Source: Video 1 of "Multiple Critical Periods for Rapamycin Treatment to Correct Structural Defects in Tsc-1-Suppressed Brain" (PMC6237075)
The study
The authors use in utero electroporation to deliver Cre-GFP to neuronal progenitors of fetal mice at embryonic day 15.5. In Tsc1 fl/fl mice this suppresses Tsc1, a negative regulator of mTOR signalling; wild-type mice given the same construct are controls. They study neuron migration and shape, and test the mTOR inhibitor rapamycin.

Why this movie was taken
It is one of two live recordings used to track moving cells and measure their velocity. It shows a coronal slice of fetal cortex (240 µm thick, prepared at about E17.5), kept at 37°C and filmed on an inverted fluorescence microscope with a 20x objective. Green should be Cre-GFP; red should be mCherry, added so cells stay detectable during serial imaging. Single panel, 49 frames. The file has no descriptive caption: whether this slice is wild-type or Tsc1 fl/fl is not stated (wild-type is only a guess from the order in the text). Frame interval, scale and slice orientation are not given.

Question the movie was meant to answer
Do labelled cells move through the slice, and if so, how fast and in what direction?

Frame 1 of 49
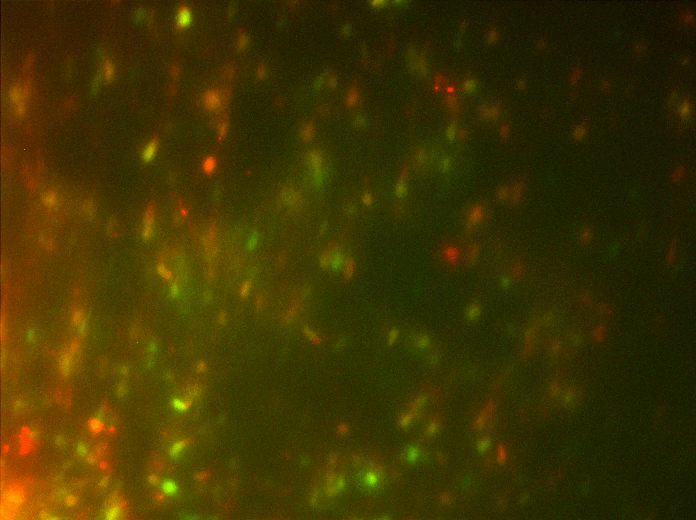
The slice holds a cohort of young cortical neurons and progenitors, probably caught partway between birthplace and cortical plate. Electroporation at E15.5 reaches progenitors lining the ventricle, whose daughters mostly become upper-layer neurons. In other work, these daughters pause as multipolar cells, become bipolar, then climb radial glial fibres: a leading process extends, and microtubule motors and actomyosin pull the nucleus after it in jumps. TSC1, with TSC2, restrains mTORC1, so Cre in floxed cells could disturb polarity, growth and migration; in wild-type cells it should not affect Tsc1. This slice's genotype is unstated.

At the start, labelled cells are scattered through the tissue and crowd toward one corner, perhaps nearer the germinal zone, though orientation is unknown. Many somata are elongated along a roughly shared axis, and a few carry short processes, as expected of bipolar migrating neurons; rounder cells could be multipolar, seen end-on or out of focus. Cells differ in their GFP-to-mCherry ratio, probably through unequal plasmid uptake. Some have a GFP-rich body with an mCherry-rich extension, which may reflect nuclear Cre-GFP and cytoplasmic mCherry. Small, intense mCherry spots could be debris or aggregates. Shared alignment suggests a migration route, but one frame cannot show movement or its direction.

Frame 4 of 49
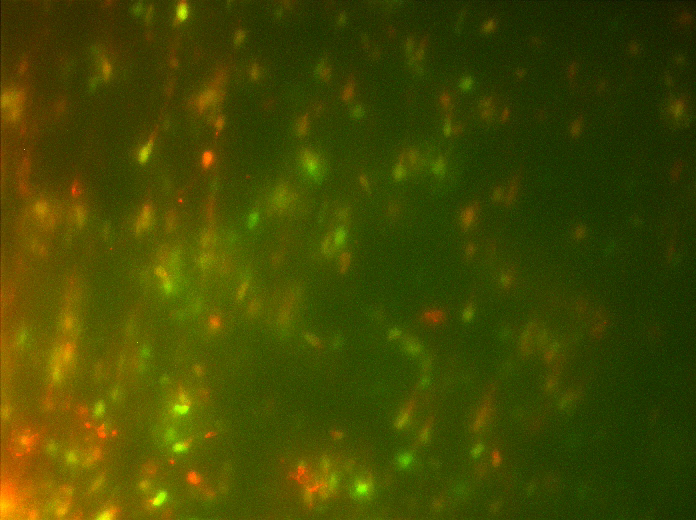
Two kinds of movement now separate: a few young neurons advance slowly along the shared axis, while mCherry-rich, GFP-poor cells roam quickly. Near the centre, a GFP-bright soma passes its slower neighbour, and two others also advance the same way; the thin mCherry process of a stationary bipolar cell points in that direction. This fits radial migration, with the nucleus following its leading process, probably toward the pial surface. Most somata only drift as the slice shifts or deforms, so they may be pausing.

The fast cells change shape from frame to frame. One runs three to four cell lengths against the neurons' direction in two intervals, stops between its neighbours and flattens sideways; radially migrating neurons would not be expected to travel backward like this. Another appears between two GFP-bright cells with branched processes, then is no longer there a frame later. They are probably microglia or macrophages, whose mCherry may come from engulfed labelled debris, though no marker confirms this. Some intense spots I called possible debris therefore probably belong to motile cells, which should not be counted as migrating neurons.

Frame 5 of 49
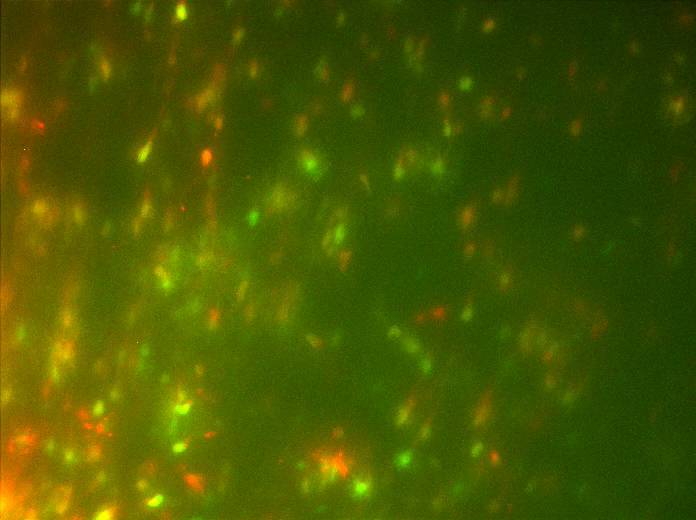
One young neuron makes a clear advance while most others pause. Right of the cell-poor area near the centre, the rear GFP-positive soma of a loose chain moves about a cell length toward the two ahead, which barely shift. This is the same general direction as the earlier advances, and a step this large in one interval fits a nuclear jump, with actomyosin and dynein probably pulling the nucleus forward; its leading process is not resolved. Bipolar cells with long mCherry processes hold their positions.

The mCherry-rich, GFP-poor cells remain the most changeable. The one that had flattened sideways now has two lobes joined by a thin bridge, as if its body were squeezing between obstacles. Among the clustered neurons lower down, separate mCherry spots give way to a broad, irregular mass, probably a phagocyte spreading or arriving, though a change in focus could contribute. Such rapid remodelling supports microglia or macrophages over migrating neurons, but does not prove it.

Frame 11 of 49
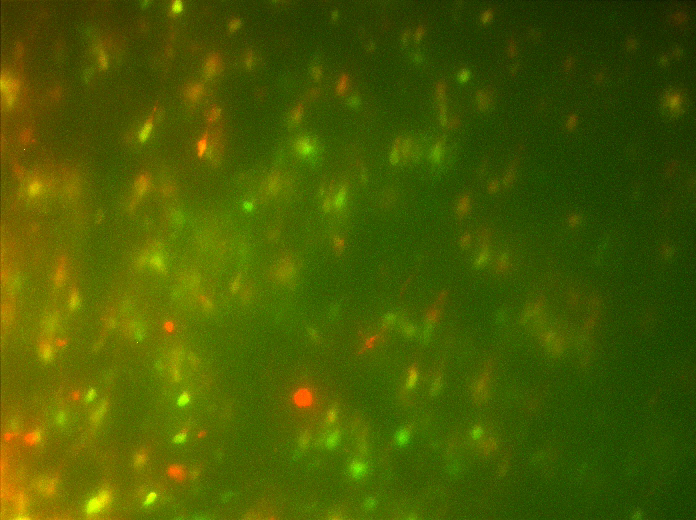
Motile scavenger-like cells dominate this interval, while young neurons move slowly in the shared direction. The broad mCherry-rich mass among the clustered neurons gathers in, pulls clear within two frames and rounds into a smooth sphere. This makes a focus change an unlikely cause. A second, fragmented mCherry body crosses several cell lengths, compacts and stops. Such contraction probably reflects cortical actomyosin tension as protrusions withdraw; rounding before division or death is also possible. In the last frame, a cell with several thin processes appears beside the neuronal chain, a shape that strengthens the case for microglia or macrophages, still without a marker.

Among neurons, a GFP-positive soma right of the cell-poor area advances a couple of cell lengths beyond the tissue drift, approaching cells ahead. The chain's rear cell also gains on its neighbours. An mCherry-rich bipolar cell now shows a short process pointing the same way, but its soma barely advances, consistent with a pause between nuclear jumps.

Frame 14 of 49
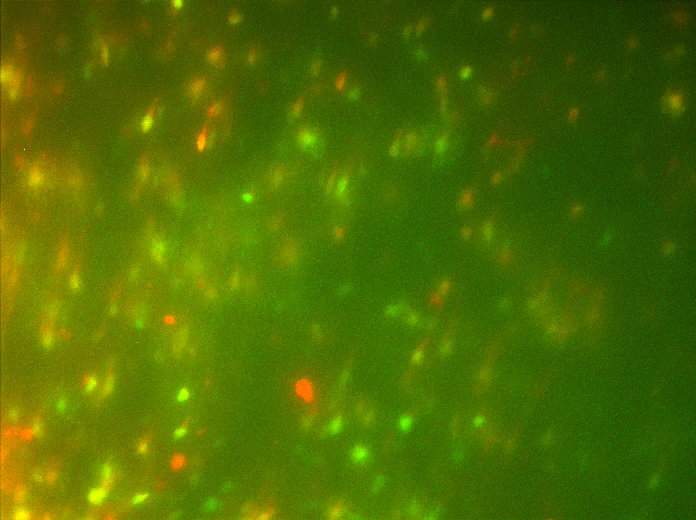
The fastest traveller is again a probable microglial cell: the branched mCherry cell beside the neuronal chain seems to cover many cell lengths in two frames, then slows. Assuming one cell, it appears stretched and branched, then compact, then anchored with a long, thin process reaching sideways, as if testing its surroundings. It heads the same general way as the neurons, so direction alone cannot identify a cell type. The rounded mCherry body becomes pear-shaped with a tapering tail, probably breaking symmetry to move again; this weakens the division-or-death alternative. A smaller mCherry body meets a GFP-positive neuron and stays against it, with no visible engulfment.

Among neurons, two neighbours below the chain separate: the dimmer advances about a cell length beyond local tissue drift over successive frames, while its brighter partner, with a thin process pointing forward, moves less. This fits neurons cycling independently through nuclear advance and pause. The mCherry-rich bipolar cell still holds its soma back behind an extended process.

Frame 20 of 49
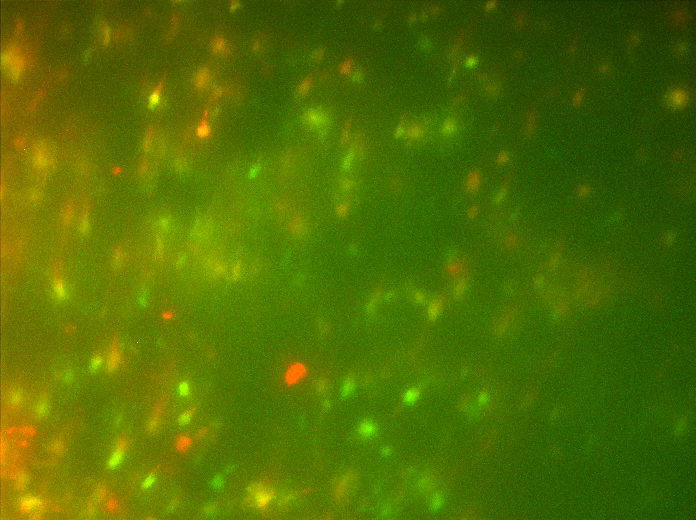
Sustained neuronal migration is now clearer. A faint, elongated GFP-positive cell behind the loose chain advances frame after frame and gains about four cell lengths beyond local drift, until it comes up beside one end of the chain. Its progress is uneven: most steps are a fraction of a cell length, but the first and last are close to a whole one, as expected if the nucleus advances in bouts of different size, probably driven by actomyosin and motor pulling. A second neuron, led by a thin process, gains more than a cell length on the chain, then stops when it arrives. Among the clustered neurons, a GFP-bright cell also moves the same way behind an mCherry-rich process. The mCherry-rich bipolar cell keeps its process while its soma rounds and lags, consistent with a continuing pause.

The probable microglia behave differently. The branched cell apparently races toward the edge of view and is gone by the end. Another, blurred mCherry body passes through the cluster and disappears, probably in depth, with no visible neuronal engulfment. The large body loses its tail and keeps reshaping but barely travels, so its pear shape did not start the sustained movement I suggested.

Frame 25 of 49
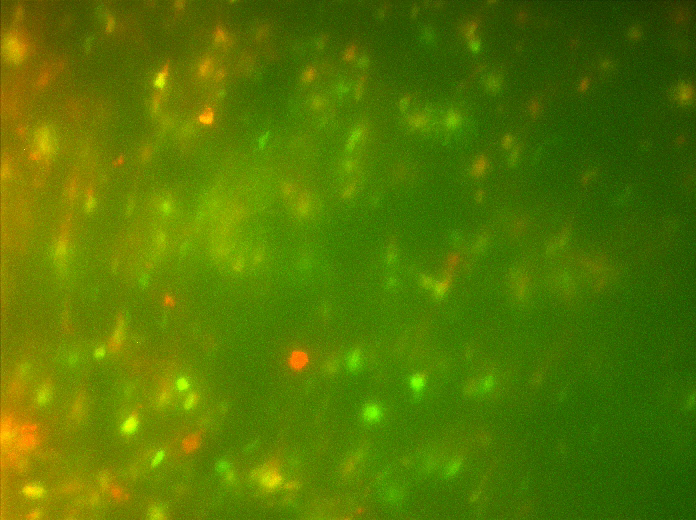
Several young neurons keep migrating in the shared direction while their neighbours mostly ride the tissue drift. In the lower cluster, the GFP-bright neuron trailing an mCherry-rich process gains about a cell length beyond that drift, in small steps over successive frames. Its elongated body becomes compact while the process still points ahead, consistent with the rear being drawn in, probably by actomyosin contraction as motors move the nucleus forward. An isolated, elongated GFP-positive cell above the middle advances by a similar amount. In contrast, two GFP-bright cells beside the large mCherry body barely move relative to each other.

The mCherry-rich bipolar cell loses its long process by the end, yet its soma only follows the drift. Its pause may therefore involve withdrawing the process, although a focus change could also hide it.

The large probable phagocyte rounds up without travelling, while a smaller mCherry body in the cluster stretches, compacts and spreads again, showing shape change without effective locomotion.

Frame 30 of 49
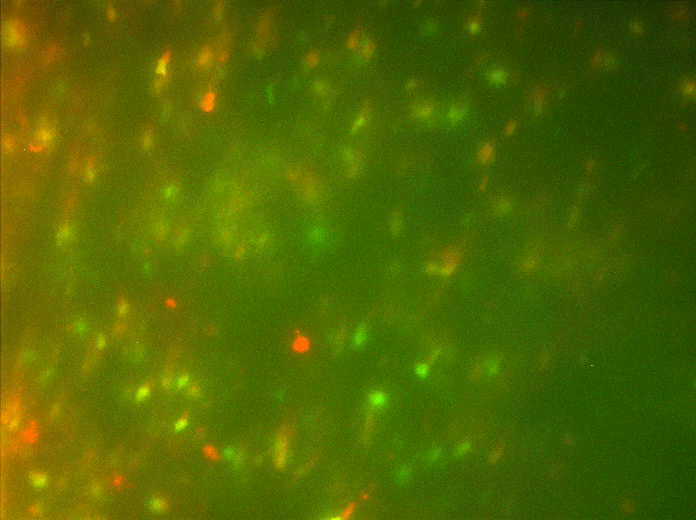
Young neurons keep migrating along the shared route, at their own paces. In the lower cluster, an elongated GFP-positive neuron extends a process with an mCherry-rich tip, lengthens as its soma follows, then becomes more compact, gaining a cell length or more beyond tissue drift. This order fits a leading process pulling ahead before actomyosin and dynein bring up nucleus and rear. Its GFP-bright neighbour also advances, while an adjacent pair barely keeps up with the drift. The isolated GFP-positive cell above the middle continues its steady run. A dim, stretched cell closes in behind a GFP-bright soma that stays put, so it should not be mistaken for that soma's trailing process.

The mCherry-rich bipolar cell again shows a short process, so its earlier loss was either temporary withdrawal or a focus change.

The large probable phagocyte turns pear-shaped, then rounds with a small bud, without travelling. The smaller mCherry body fragments, compacts and slips sideways against a GFP-positive neuron, with no visible engulfment.

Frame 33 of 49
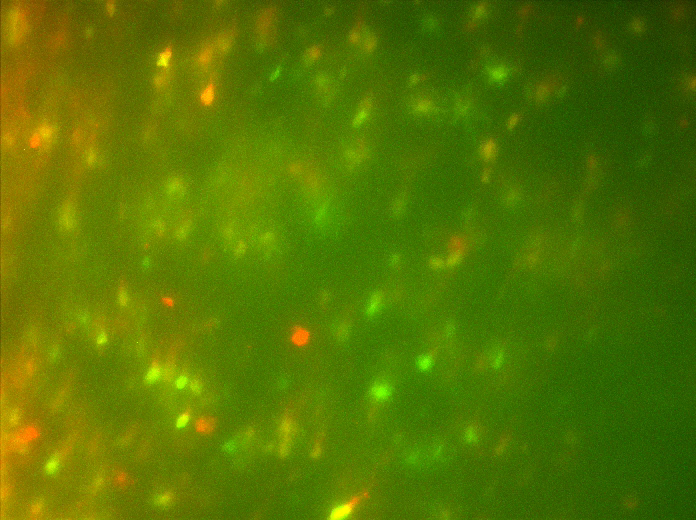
Young neurons keep migrating along the shared route, each on its own schedule. The GFP-positive neuron nearest the large mCherry body lengthens and gains about a cell length beyond the drift in similar steps each frame, the pattern expected of repeated small nuclear advances. In the lower cluster, a bright neuron overtakes a neighbour that stays put, taking its largest step last. At the lower edge, a GFP-bright soma with an mCherry-rich process comes further into view, probably carried by the drift. A bright knot in its process lags the surrounding tissue by a fraction of a cell length, so the stretch between knot and soma shortens. This may be withdrawal of the process or rearward movement of the swelling; it is not evidence that the nucleus is advancing.

A dim streak ahead of one compact GFP-bright cell pulls away from it, so what looked like its forward process was probably a separate migrating cell.

The smaller mCherry body leaves the GFP-positive neuron it was touching and spreads beside another, leaving the first intact: probably microglial contact without engulfment. The large body loses its bud and only drifts.

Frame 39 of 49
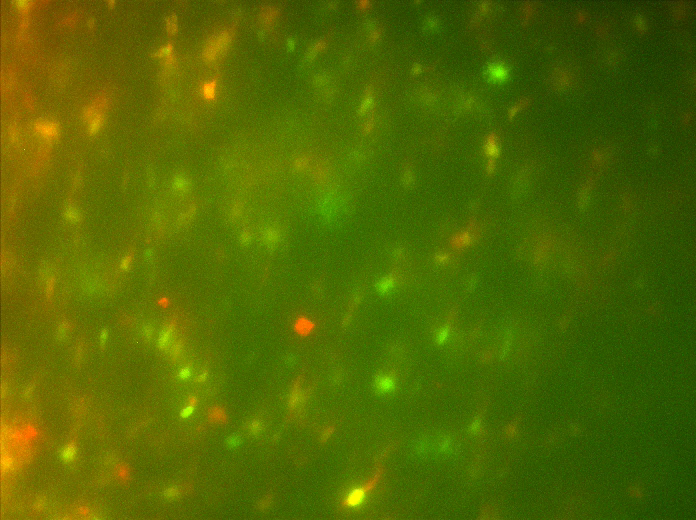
While several young neurons keep migrating along the shared route, one that has stood still now appears to break up. The GFP-bright bipolar neuron near the mCherry-rich one loses its smooth soma and leading process between frames 34 and 36; lumps and side fragments replace them, and GFP and mCherry both fall by about half. Its mCherry-rich neighbour stays sharp, so a general focus change is unlikely. This is probably degeneration, though no death marker reports it.

Among the movers, one shows the jump-and-pause rhythm most plainly. Beside the small mCherry body above the clustered neurons, a faint, elongated neuron shortens into a compact soma as it leaps about a cell length in one interval, then only creeps. This fits a stretched cell whose nucleus and rear are drawn forward together, probably by dynein and actomyosin. The isolated GFP-positive cell near the top almost stops, then resumes smaller steps. The neuron that was overtaking its neighbour in the cluster pulls further ahead, with larger steps at the start and end. The neuron nearest the large mCherry body stretches and gains over a cell length beyond drift. Next to the clustered neurons' leader, a GFP-bright neuron merely drifts while its mCherry-rich process becomes more distinct.

The large probable phagocyte turns angular without travelling; the smaller one edges away from an intact neuron.

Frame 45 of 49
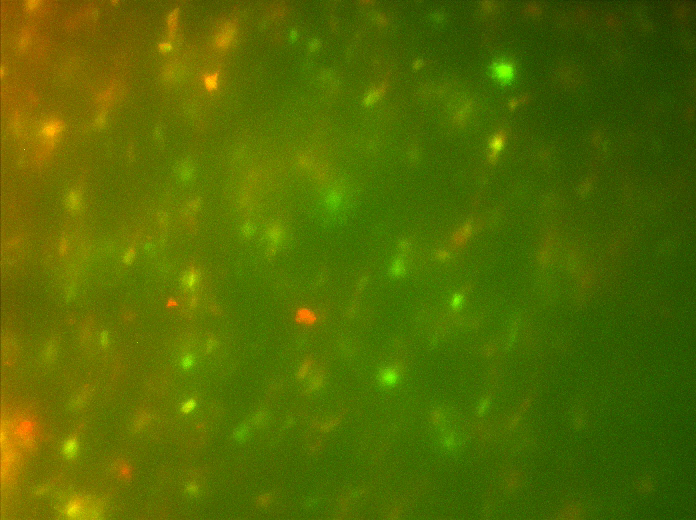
One labelled neuron probably dies while others keep migrating. At the lower edge, the GFP-bright cell with a long mCherry-rich process rounds up as the process withdraws. In the next interval its mCherry drops to background, leaving only a small, compact GFP spot; this dims to about a quarter a frame later and then fades slowly in the same place. This order suggests membrane rupture releasing cytoplasmic mCherry before Cre-GFP leaves a shrunken nucleus. A focus change would be expected to blur both signals together, and neighbouring cells stay sharp; the cause, perhaps phototoxicity or slice stress, is unknown. The smaller probable phagocyte by the cluster disappears in the same interval, by rupture or by moving out of focus.

Above the clustered neurons, the GFP-bright neuron that had overtaken its neighbour runs about three cell lengths in a few frames, starting with a step of about one, and slides past the small mCherry body in apparent contact without being engulfed. Its steps then shrink to nothing, so a sustained run ends in a pause. The neuron that had leapt earlier stays where it was, and the isolated GFP-positive cell near the top has also stopped. Beyond the large, still reshaping mCherry body, another GFP-bright neuron gains over a cell length and becomes compact. In the cluster, a GFP-bright neuron's mCherry-rich process fades without any clear advance of its soma.

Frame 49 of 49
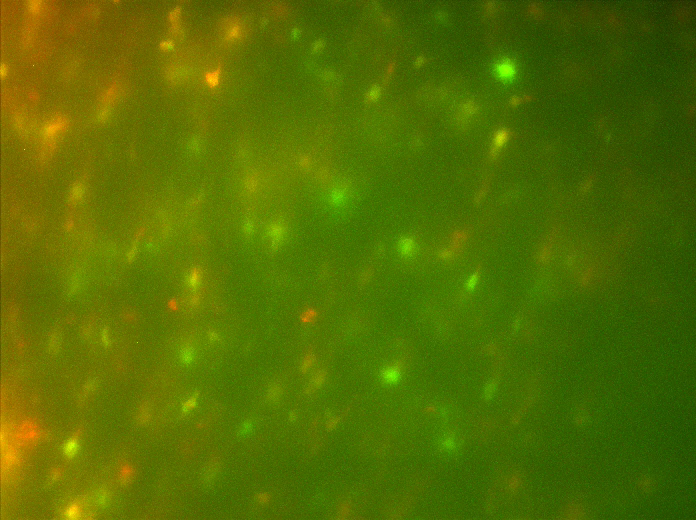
Young neurons are still migrating to the end, and two beyond the large mCherry body show different phases of the cycle. The nearer starts as a GFP-bright soma with a dimmer swelling ahead; the gap fills as it elongates, then all the signal gathers into one round soma at the front. In other migrating neurons, the leading process dilates and the nucleus then moves into it, which fits, though two overlapping cells could look similar. The second nearly pauses for two intervals behind a thin mCherry process, then stretches and gains about a cell length in the last two.

Farther along, a faint, slender profile separates from an mCherry-rich soma and glides toward the bipolar cell ahead, probably a separate neuron. Two very bright GFP cells barely move. The large mCherry body abruptly shrinks and dims in the last frame; contraction, fragmentation or movement in depth remain possible.

Overall, a subset of labelled neurons moves intermittently in one shared direction. Without scale, timing or genotype, absolute speed and any Tsc1 effect cannot be judged.

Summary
Young cortical neurons in the slice advance along a shared axis, probably toward the pial surface on radial glial guides. In other work, dynein and actomyosin bring the nucleus forward into the leading process (PMC5532600). Frame 1 shows aligned cells scattered through the tissue. By frames 4–5 a few neurons advance, one by about a cell length in one interval, while most only drift with the tissue. From frames 11–20 one faint neuron gains about five cell lengths in steps of uneven size, and from frames 20–39 several more advance and overtake neighbours. The mCherry-rich bipolar cell lags throughout, its process apparently coming and going. From frames 33–49, neurons beyond the large mCherry body stretch, round up and gain several cell lengths over a bright neighbour; a cluster neuron runs about three lengths around frames 39–44, then stops, and the isolated cell near the top also stops by about frame 40. Two non-migrating neurons are probably lost: one breaks up around frames 34–36, the other rounds up and loses its mCherry at frames 40–41. Shape-changing, GFP-poor mCherry bodies, probably microglia or macrophages, travel fast early on; the largest rounds up by frame 11, then only reshapes and drifts, shrinking at frame 49.

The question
Partly answered. Labelled neurons do move, in one general direction along their long axes: frames 11–20, 25–33 and 33–49 show it best, because neurons gain on slower neighbours there. From frames 33–49, two GFP-bright neurons gain roughly two and a half and four cell lengths beyond drift, the faster about a quarter of a cell length per frame. The tissue itself slides about six cell lengths the same general way, mostly before frame 34 and unevenly across the field, so raw tracks would greatly overestimate speed, and small gains remain uncertain after correction. Without frame interval or scale, absolute velocity cannot be given, and without orientation "toward the pia" is an inference. The genotype is unstated, so the movie says nothing about Tsc1 loss or rapamycin.

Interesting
1. Fast, shape-changing mCherry-rich cells (frames 1–20), one running against the neurons, could be microglia carrying mCherry from engulfed debris, and could contaminate velocity tracking. In other work, plasmid DNA injected into the fetal ventricle alters the distribution of cortical microglia (PMC6325556). Confidence is moderate for motile non-neuronal cells, lower for microglia. Test by filming slices from Cx3cr1 reporter mice with a compatible fluorophore, or by Iba1 staining afterwards.

2. The neuron at the lower edge withdraws its process, loses mCherry in one interval, and leaves a compact GFP spot that fades in place (frames 40–45). This fits death with membrane rupture better than leaving the focal plane. The bipolar neuron that fragments around frames 34–36 suggests it is not the only loss. Confidence is fairly high for the first, moderate for the second. Test with a death dye or caspase reporter, z-stacks and varied light dose.

3. Neighbouring neurons pause and run independently, and bright GFP does not predict movement: one bright cell mostly drifts while others pass it. This could reflect cell-intrinsic timing or differences in mTORC1 activity. I am confident of the heterogeneity, but its cause is a guess. Test by drift-corrected 3D tracking, then TSC1 and phospho-S6 staining of the same cells in slices of known genotype, with and without rapamycin.

